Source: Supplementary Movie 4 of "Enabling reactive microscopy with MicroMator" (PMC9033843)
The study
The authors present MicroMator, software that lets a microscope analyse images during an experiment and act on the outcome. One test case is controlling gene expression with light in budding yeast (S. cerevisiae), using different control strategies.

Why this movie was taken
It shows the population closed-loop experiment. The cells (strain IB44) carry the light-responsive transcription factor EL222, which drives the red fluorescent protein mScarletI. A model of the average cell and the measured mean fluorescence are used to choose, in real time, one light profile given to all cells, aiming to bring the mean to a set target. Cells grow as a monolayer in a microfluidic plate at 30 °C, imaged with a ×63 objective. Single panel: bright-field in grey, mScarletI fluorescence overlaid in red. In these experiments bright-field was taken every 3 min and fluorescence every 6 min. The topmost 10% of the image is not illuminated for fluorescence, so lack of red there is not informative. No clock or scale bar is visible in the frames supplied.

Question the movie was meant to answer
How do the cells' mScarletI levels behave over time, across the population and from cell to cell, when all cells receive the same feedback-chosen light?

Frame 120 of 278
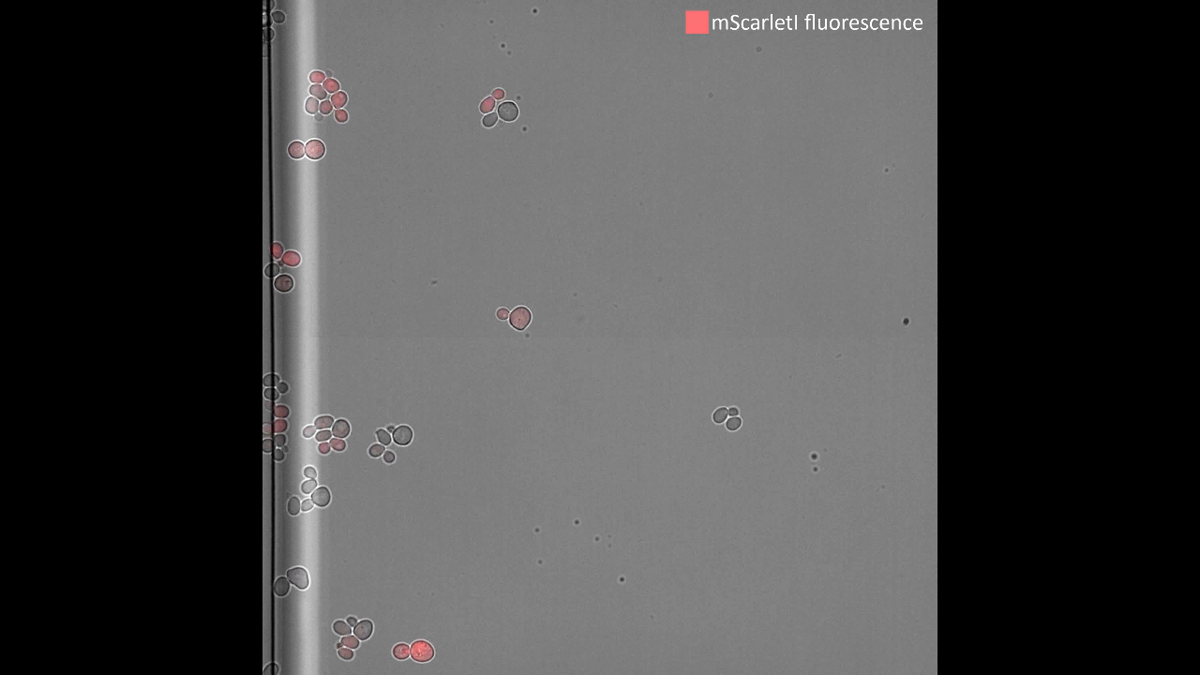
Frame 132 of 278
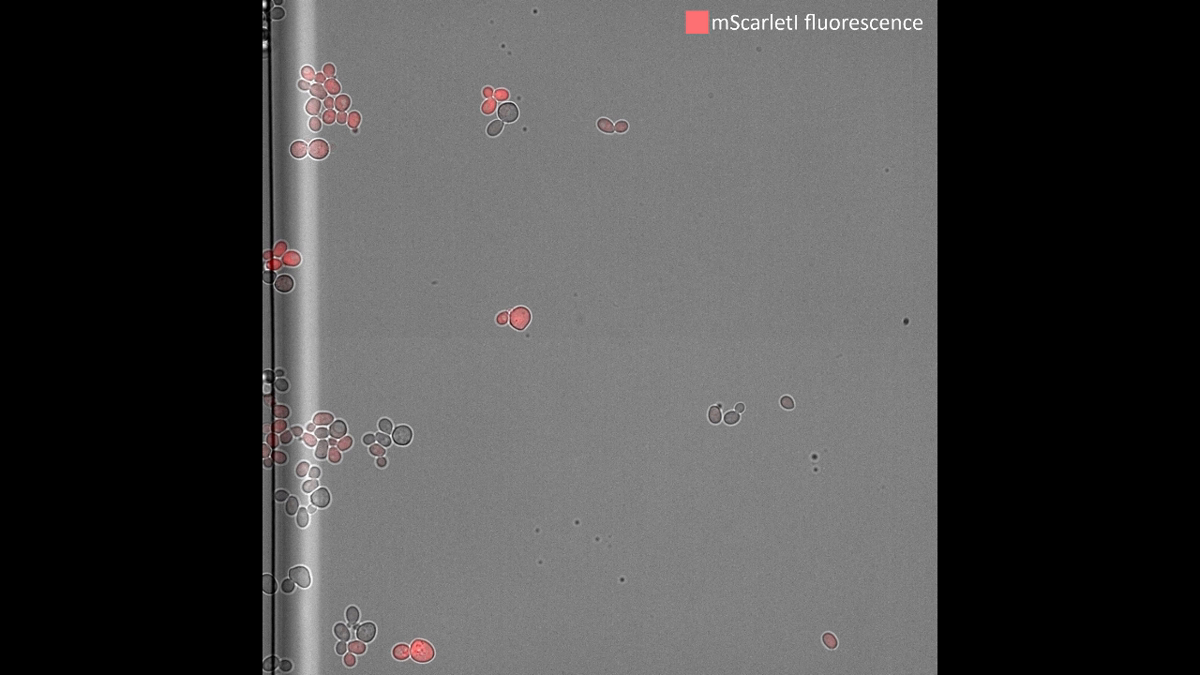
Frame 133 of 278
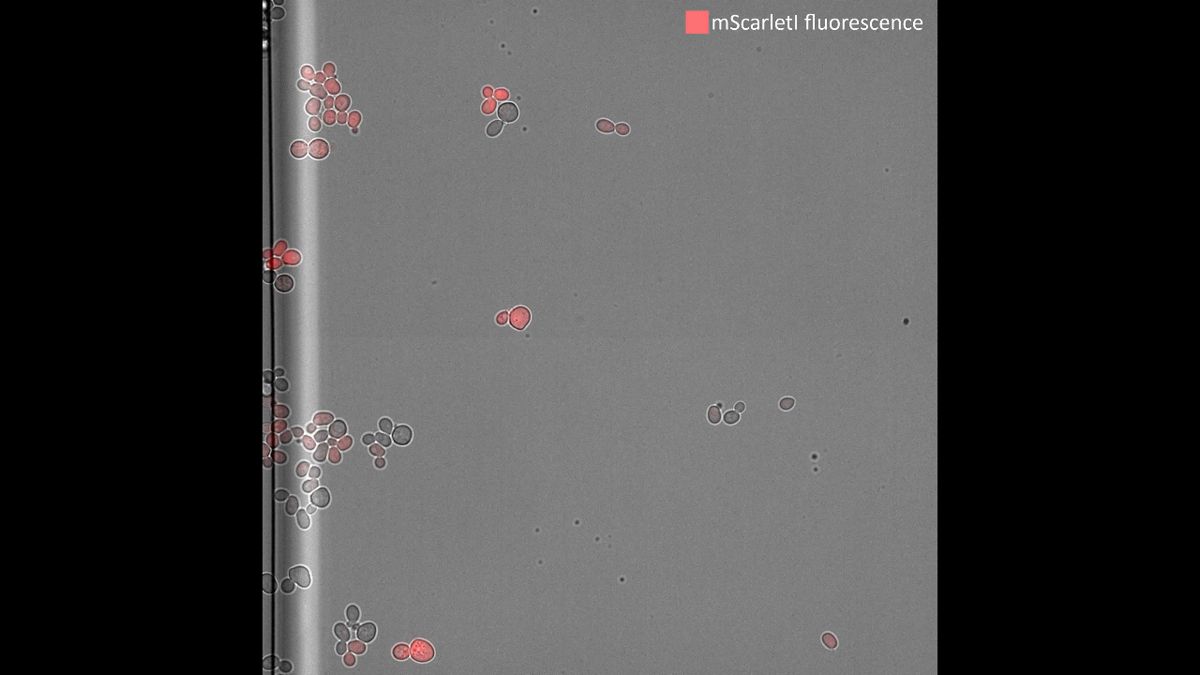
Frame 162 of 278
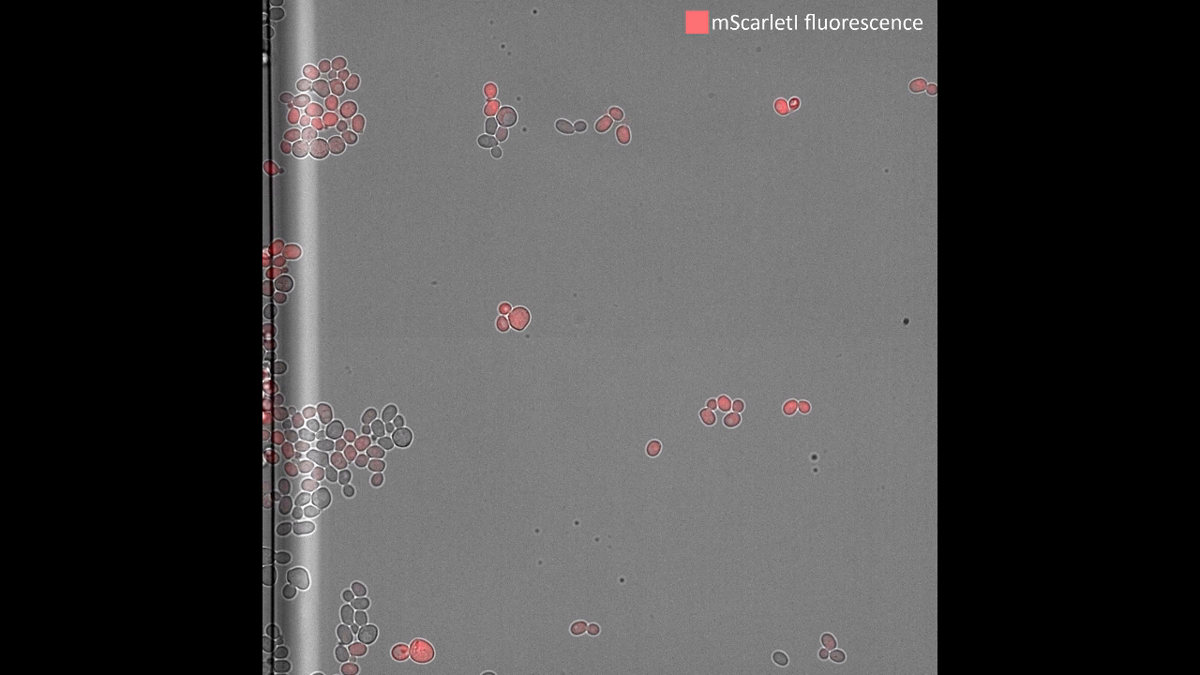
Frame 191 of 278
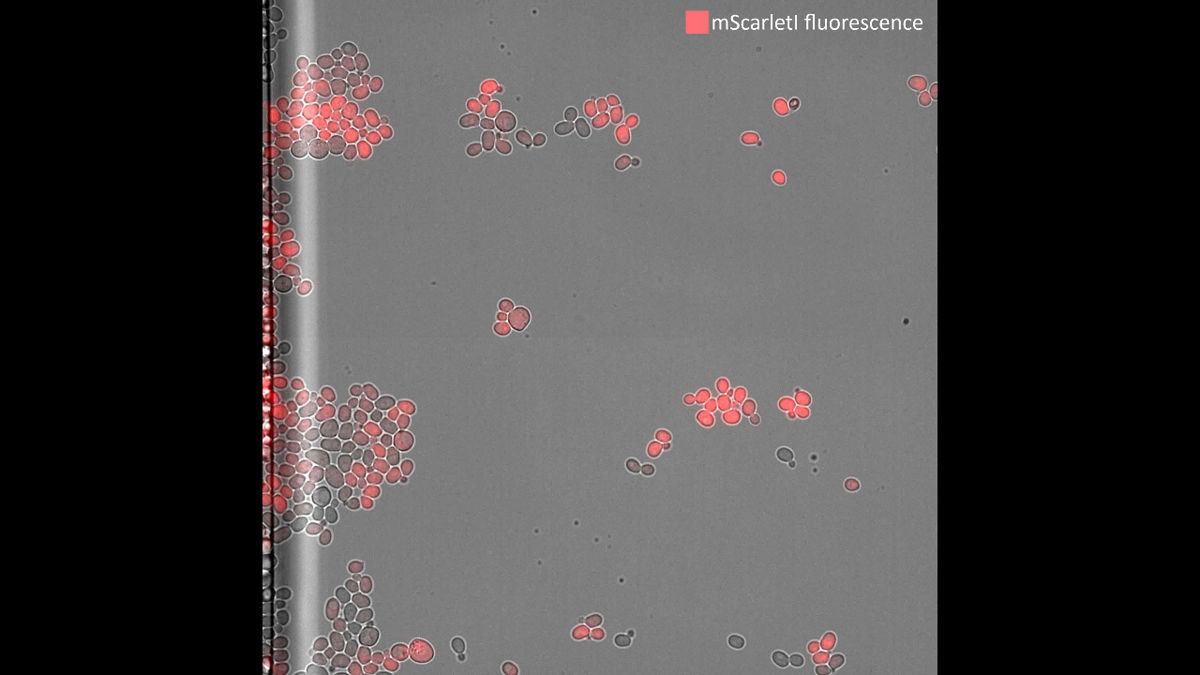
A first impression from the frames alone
Large founders respond to the first induction but stay dim through the second, much larger rise. Seen: the pair is among the earliest cells to fluoresce (frames 107-113). It pales by frames 159-172, and then a short row of large, granular, dim cells persists beside intense small cells (frames 191-278). Small cells below them at frames 212-218 are also dim. Inference: these cells had a working EL222 switch, so their later dimness is a loss of responsiveness or output rather than a cell that never responded. Ageing, a low biosynthetic rate per volume, light stress or loss of the cassette could explain it. The notes record that large cells are dim, but not this change from early responder to weak responder.

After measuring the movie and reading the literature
Large yeast respond once, then stay dim
Two large yeast cells lit up normally at the first light treatment, made one daughter each, and then all four cells made no more buds and stayed dimmer than their neighbours during the second, larger rise; this is one family of cells, and why it happened was not tested.

The decisive tests are missing: no age or viability mark, constitutive reporter, dark control or raw fluorescence. Cause is therefore untested, and the case is one group of four cells.

Two large founders sit under the upper cluster. When induction begins both turn red on time; the right one reaches an R-G of about 49 by frame 133, around the upper quartile of its neighbours. The overlay adds only to red, so the bright stripe does not explain this or the later dimness.

At about frame 133-136 each founder makes one bud. The reader's third large cell is the right founder's bud; a fourth large cell is the left one's. As the buds fill, the mothers pale. Mother-plus-bud signal is 14.7 at frame 135 and 15.5 at 167 for the right pair and 9.1 and 8.7 for the left, while the mothers alone lose about 41% and 62%. The paper's light bar shows light mostly off around then. The paling is thus probably sharing of existing protein with little net synthesis, not loss of responsiveness, although synthesis balanced by bleaching would look the same.

After that none of the four is seen to bud again up to frame 278. The buds swell to their mothers' size. In the second step the neighbours go from 31 to at least 131 and the right founder from 27 to 30. The reader's claim of weak response holds for that founder, 1 of 4. The left founder gains about 60% and the two buds rise from 27 to 42 and 24 to 38, so output is low, not absent.

My best account, at 40%, is a group in terminal arrest with generally low output. Ordinary variability, at 35%, is close behind. Against a general rule: 3 of 4 large cells in movie 3 and 2 of 3 in movie 5 rise past their first peak, a large mid-field founder keeps budding yet fades from 83 to 27, and an ordinary dividing clone beside the row is also dim. For it: 3 of 3 other large early responders in movie 4 also fade, though two of these were red before light.

Fig. 3d contains weak traces but does not identify these cells. The reviewers' reply blames the unlit top strip, which does not cover them; I did not view its Fig. 2 as an image. Impaired induction in oversized or old yeast is already published (PMC6386581). What remains is a small extra case, read with a light switch.

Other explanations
1. Ordinary cell-to-cell or clone variability that happens to include large cells (35%). For: wide trace spread in Fig. 3d, some barely rising; size and R-G uncorrelated in the field (Spearman -0.02, 0.01, 0.09, 0.12; large stripe cells often missed); dim ordinary-sized clone. Against: all four members of one group are arrested and dim.
2. Size alone (8%). For: known in oversized yeast. Against: 3 of 4 large cells in movie 3 and 2 of 3 in movie 5 rise past their first peak; in movie 4 two large cells dim in step one also rose in step two, about 28 to 54 and 5 to 79; sphere volume about 130 fL on an assumed pixel size, below the 200 fL of PMC6386581.
3. EL222- or cassette-specific loss (7%). Not separable from general decline; against: 3 of 4 cells still gain signal.
4. Light stress (10%). Neighbours under the same light divide, and the founders were large and slow beforehand; no dark control.
5. Stripe or overlay artefact: rejected (additive R-G; D2 lies off the stripe).

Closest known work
PMC6386581 (Neurohr 2019; opened by passages). Same: large or aged yeast have impaired gene induction, slowed cycle, and synthesis that stops scaling with volume. Different: cdc28, pheromone or age enlarged cells above 200 fL; GAL1, FIG1, CLN2 reporters with promoter-specific defects (Gal80, pheromone signalling), and CLN2 finally reached normal amplitude; no optogenetic, estradiol or tetO passage came back from my keyword read. Left as new: only a single early-responding group read with a light switch.
PMC10130656 and PMC10300134 (abstracts only, not opened): lower ribosome content in arrested yeast; EL222 characterisation. Neither abstract mentions this pattern.
PMC9033843 (source, opened): same cells in aggregate only.

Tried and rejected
Stripe masking. Saturation of the four cells: their R-G and red stay below the limit; only neighbours clip, which makes the contrast conservative. Size as a general rule. Small dim cells as offspring of the row. A possible D2 bud at frames 173-187 belongs to a bright neighbour. 'Upper-mid' fixed ROI in a check is not one stable cell and is not used. Measurements against my reading: P1 +60%, D1 and D2 gains, mid-field founder fading without arrest, dim dividing clone, 5 of 7 large cells in movies 3 and 5 rising.

